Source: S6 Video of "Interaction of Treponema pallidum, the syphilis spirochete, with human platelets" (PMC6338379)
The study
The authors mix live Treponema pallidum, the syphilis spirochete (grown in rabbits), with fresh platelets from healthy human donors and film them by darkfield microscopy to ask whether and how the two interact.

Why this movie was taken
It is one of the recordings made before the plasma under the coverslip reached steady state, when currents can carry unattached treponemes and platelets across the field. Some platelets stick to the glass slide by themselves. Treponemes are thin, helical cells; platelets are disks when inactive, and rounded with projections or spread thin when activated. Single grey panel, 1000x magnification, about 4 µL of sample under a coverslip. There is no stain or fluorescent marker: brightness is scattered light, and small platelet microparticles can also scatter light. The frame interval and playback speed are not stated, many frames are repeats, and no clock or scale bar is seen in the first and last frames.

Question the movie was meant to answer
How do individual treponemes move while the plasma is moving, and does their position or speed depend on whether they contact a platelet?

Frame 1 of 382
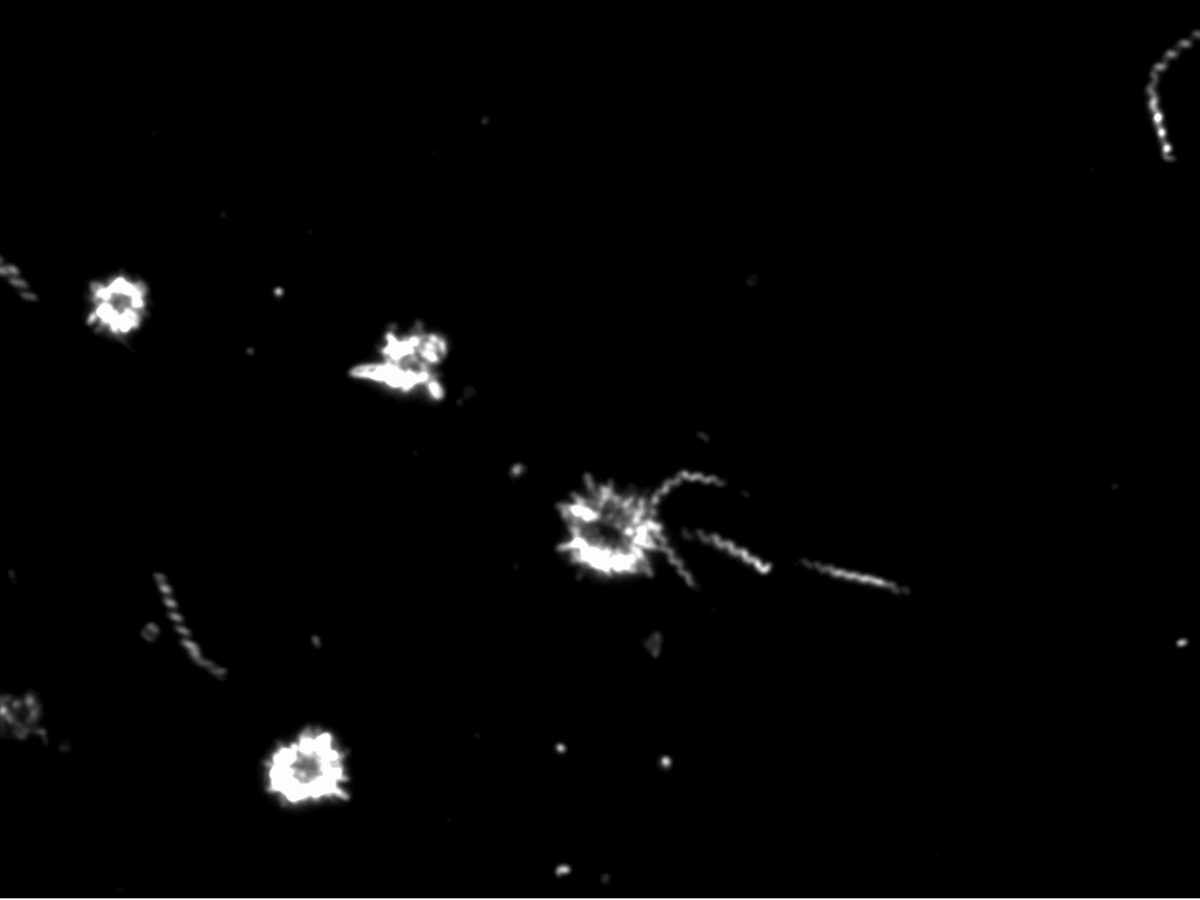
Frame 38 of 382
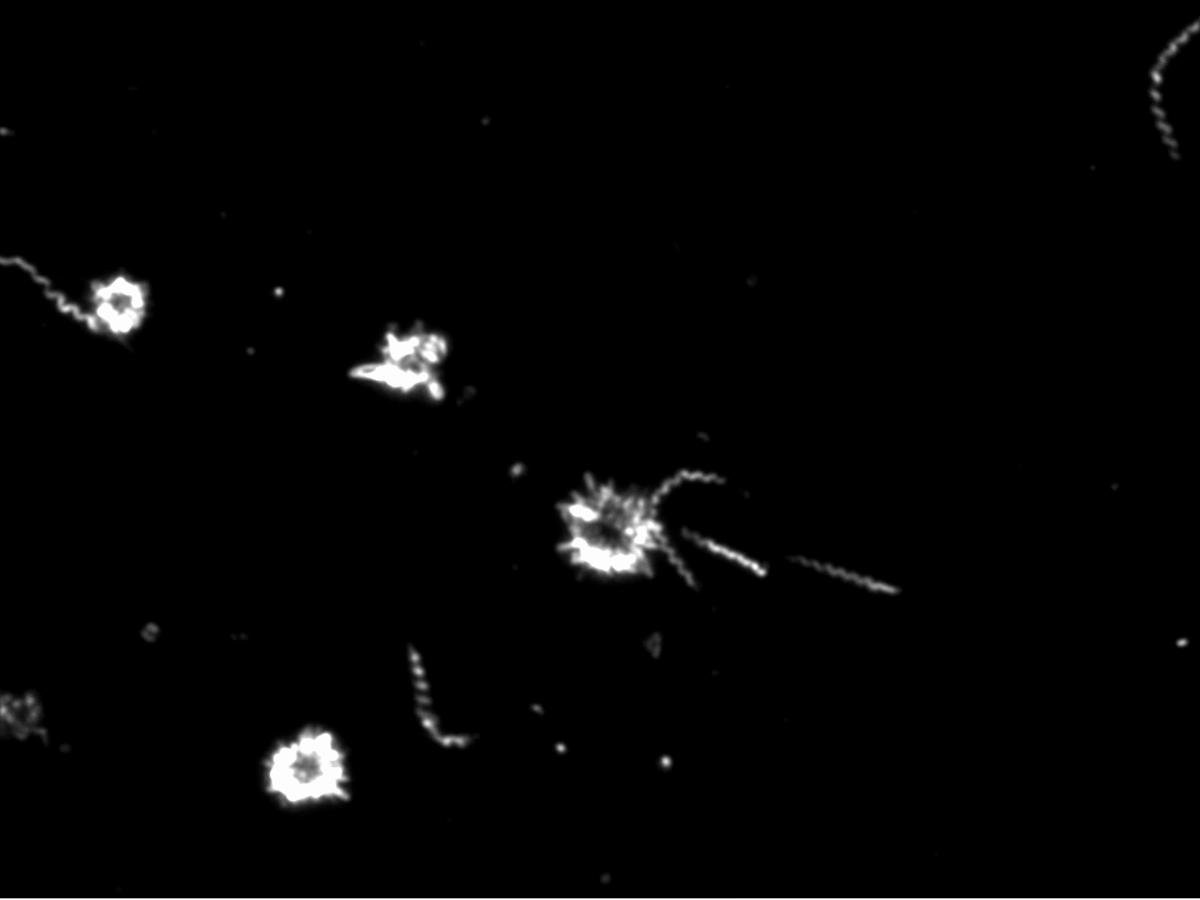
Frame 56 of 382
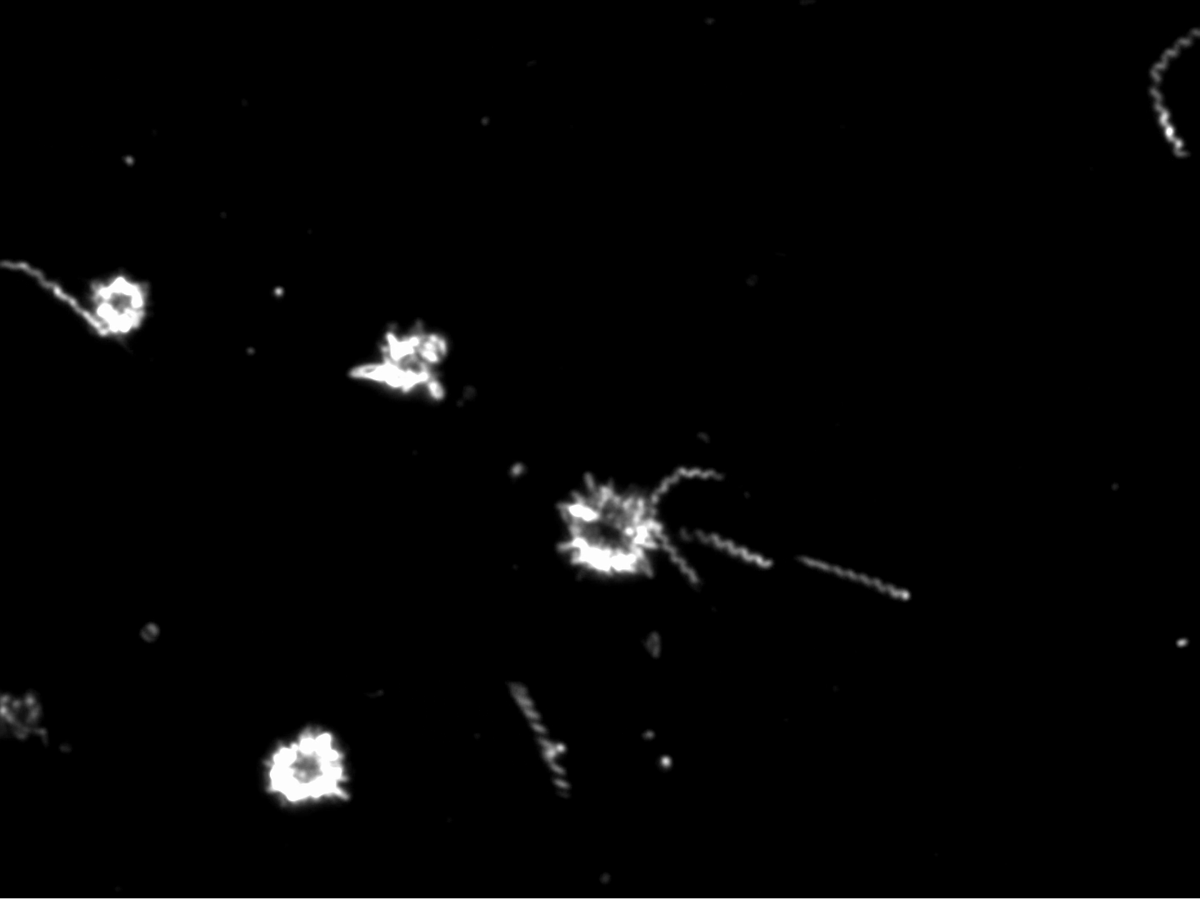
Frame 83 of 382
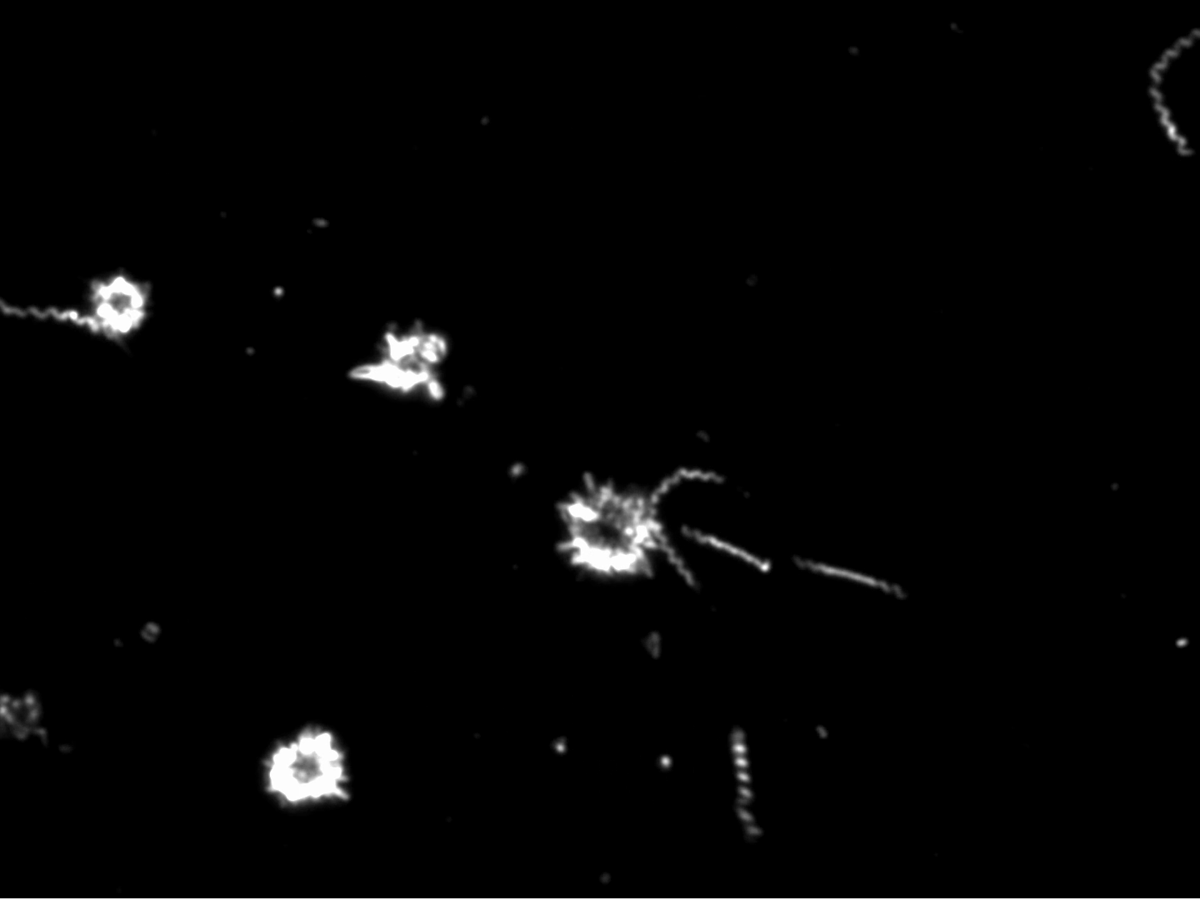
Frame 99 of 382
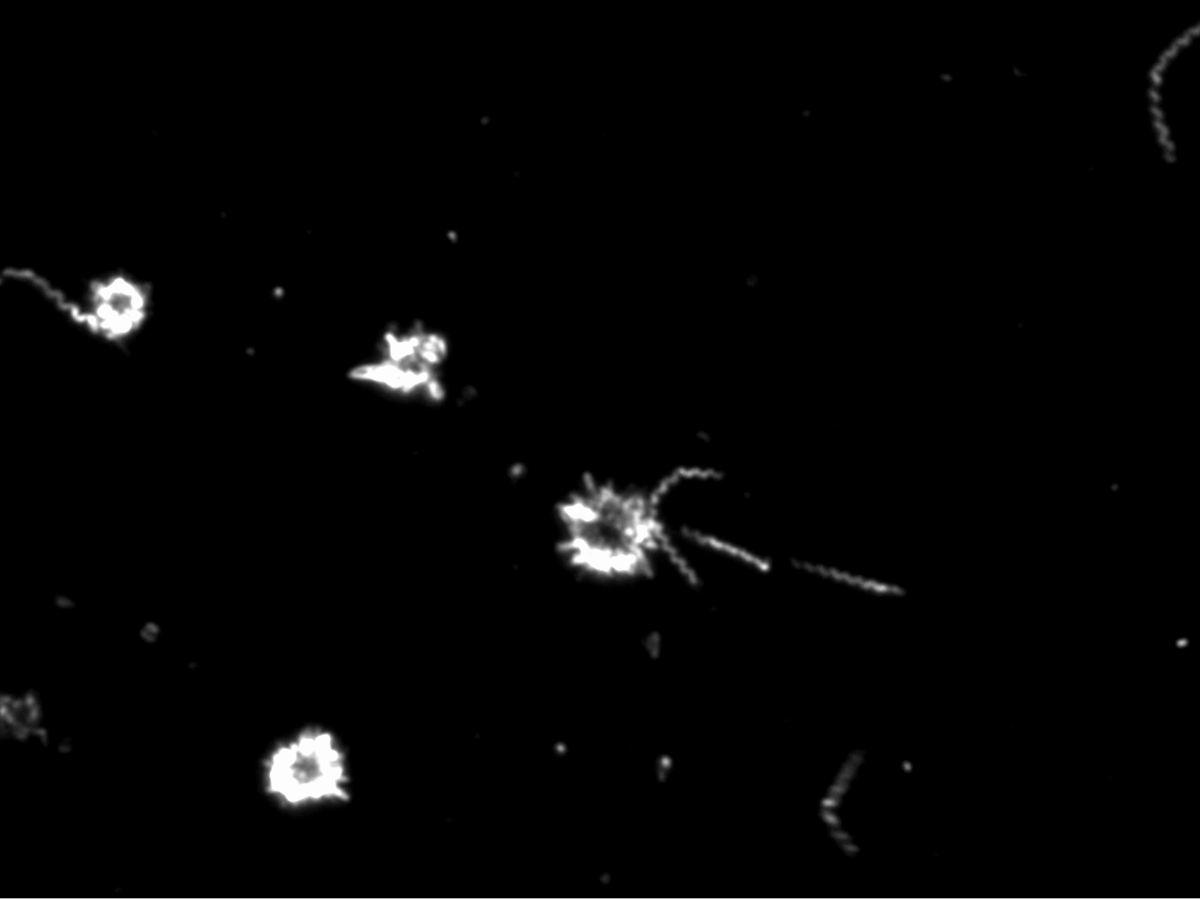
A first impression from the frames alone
The 'platelet-free' fourth cell may be tied end-to-end to the third cell. Seen: for most of the movie the two lie almost in one line with a narrow dark gap, and the fourth's near end stays close to the third's far end. It approaches that end around 305-326 and keeps roughly its place while the rest of the cell swings and shortens. Each visible segment is clearly shorter than the cell released from the small platelet. Known: T. pallidum divides by transverse fission. Inference: they could be recently divided sisters joined by a thin bridge, or one long cell with a segment too dim or too deep to see. This would explain how the fourth resists flow without visible platelet contact and would make it indirectly platelet-held. The notes consider an unseen tether but not a link to the neighbouring cell.

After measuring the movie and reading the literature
Two in-line syphilis bacteria cycle at different rates
In one pair of syphilis bacteria lying end to end behind a platelet, the two bodies cycle at clearly different rates, which argues against one cell or joined twins, but their facing tips tend to move oppositely, so a loose invisible link cannot be ruled out.

Downstream of the large platelet lie two short treponemes almost in line. The question was whether the outer, fourth cell, without visible platelet contact, is tied to the third as a recent sister or as part of one long cell. This is one pair in one movie.

What cannot be tested comes first. The background is clipped to black, the third cell is never removed, and flow at the fourth cell's depth is unknown. The stated refutation, uncorrelated facing tips, was not met.

The arrangement is real: an 8 degree difference in axis and a gap of about 1.2-1.9 um, narrowing near frame 305 and widening near 372. The length argument is weak, since the fourth cell is as long as two of two measured drifting cells.

The bodies cycle differently. The fourth cell's helix pattern travels about 14 cycles in 9.5 s; the third's does not advance. By itself this was not decisive: a clearly cycling cell at top right also shows no advance. Pattern contrast, which recovers that cell's 0.97 Hz cycle, gives about 0.4 Hz for the third cell and almost nothing near 1.5 Hz. One continuous body, or sisters joined at a septum, should not easily do this, although wave phase is not strictly body roll. Four of five measured cells have largely fixed patterns, so the third is ordinary. A point of essentially zero light lies in the gap in 174 of 174 frames.

Evidence against full independence remains. The tips step in opposite directions (r = -0.51, n=124); control pairs reach 0.30 over that window and 0.39 in short ones, and some are nominally significant. Both tips share a 1.56 Hz component, but coherence is borderline. When the fourth cell pauses, the third's tip wobble halves, but so does that of two other cells. A slack link and fluid coupling fit equally.

The fourth cell stays put while particles pass at a median 8.2 um/s, even when its wave nearly stops. Either something holds it or its fluid is nearly still.

The paper describes indirect binding via another treponeme, 14% of interactions, with visible overlap. Fig 6 draws this fourth cell but leaves it unmarked; S6 Fig and S3 and S4 Tables do not treat it. I conclude two separate cells (about 90%), an unseen anchor as the leading cause (43%), a loose tip link possible (25-27%), and a single or septum-joined cell unlikely (8%). The mechanism is untested.

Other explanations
1) Loose, twist-tolerant link between cells 3 and 4 (27%). FOR: tips anticorrelate at -0.51, more than any control pair; wobble grows along cell 3 toward the gap, though a free end would also swing most; cell-3 tip wobble falls 1.43 to 0.69 px RMS when cell 4 pauses. AGAINST: that fall also occurs in cell 2 (0.30 to 0.13) and the bottom cell (2.29 to 1.15), so it is not specific; r is not significant during the pause; no gap light in frames 1-290; gap varies 2.7-fold; coherence borderline. Fluid coupling is equally possible and untested.
2) One cell with a dark middle, or sisters joined at a septum (8%). FOR: span about 230 px (11 um) is a plausible cell length; shared 1.56 Hz tip motion and a phase that rises along both cells in the same direction. AGAINST: different body cycles, dark point in every frame, independent late bending. Wave phase is not strictly body roll, so a flexible join is not absolutely excluded.
3) Nearly still fluid at the glass or in the platelet wake, with upstream swimming (20%). FOR: wave runs downstream, which should push the cell upstream (inference); local flow unmeasured. AGAINST: it holds, and shifts upstream around frames 300-310, with the wave nearly stopped.
4) Artefact (2%): repeats removed; the static object has no 1.56 Hz peak.

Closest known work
Nearest: PMC6338379 (source, opened): indirect binding through another treponeme, with visible overlap. Left as new: one unmarked pair with a dark gap, differing body cycles and opposed tip motion; contact is unproven.
PMC2408724 (opened at passages): Borrelia tethering, dragging and stationary adhesion under flow, to endothelium rather than to another spirochete.
PMC6020297 (opened at passages): T. pallidum flat-wave regions, variable length from elongation and division, tangled clusters of 2-10; no end-to-end held pair in those passages.
PMC13712777 (opened at passages): Borrelia septum placement and flagella; background only.
PMC13720188 (opened at passages): T. pallidum attachment to human cells, single-polar attachment; no cell-to-cell link in those passages.
Six searches gave no title or opening describing an end-to-end treponeme tether under flow; this is not proof of absence.

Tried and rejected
Level correlations of tips carried slow drift (cell 3 versus static r=0.55-0.61), so steps and detrended traces were used. Lagged correlation of the tips was not significant (0.57 against a 95% null of 0.59). Phase at 1.57 Hz rising along both cells suggested one body, and weak 1.5 Hz total-brightness power in cell 3 (0.13) fits it; pattern contrast did not support it. Net wave phase alone was rejected as a rotation test because it gave zero for the visibly cycling top-right cell; the contrast test replaced it. Tip phase difference drifts between windows (R 0.64), against strict locking. The first particle tracker found one track; the corrected one found 42. Cell-3 length jumps of 86 to 98 px are threshold breaks.

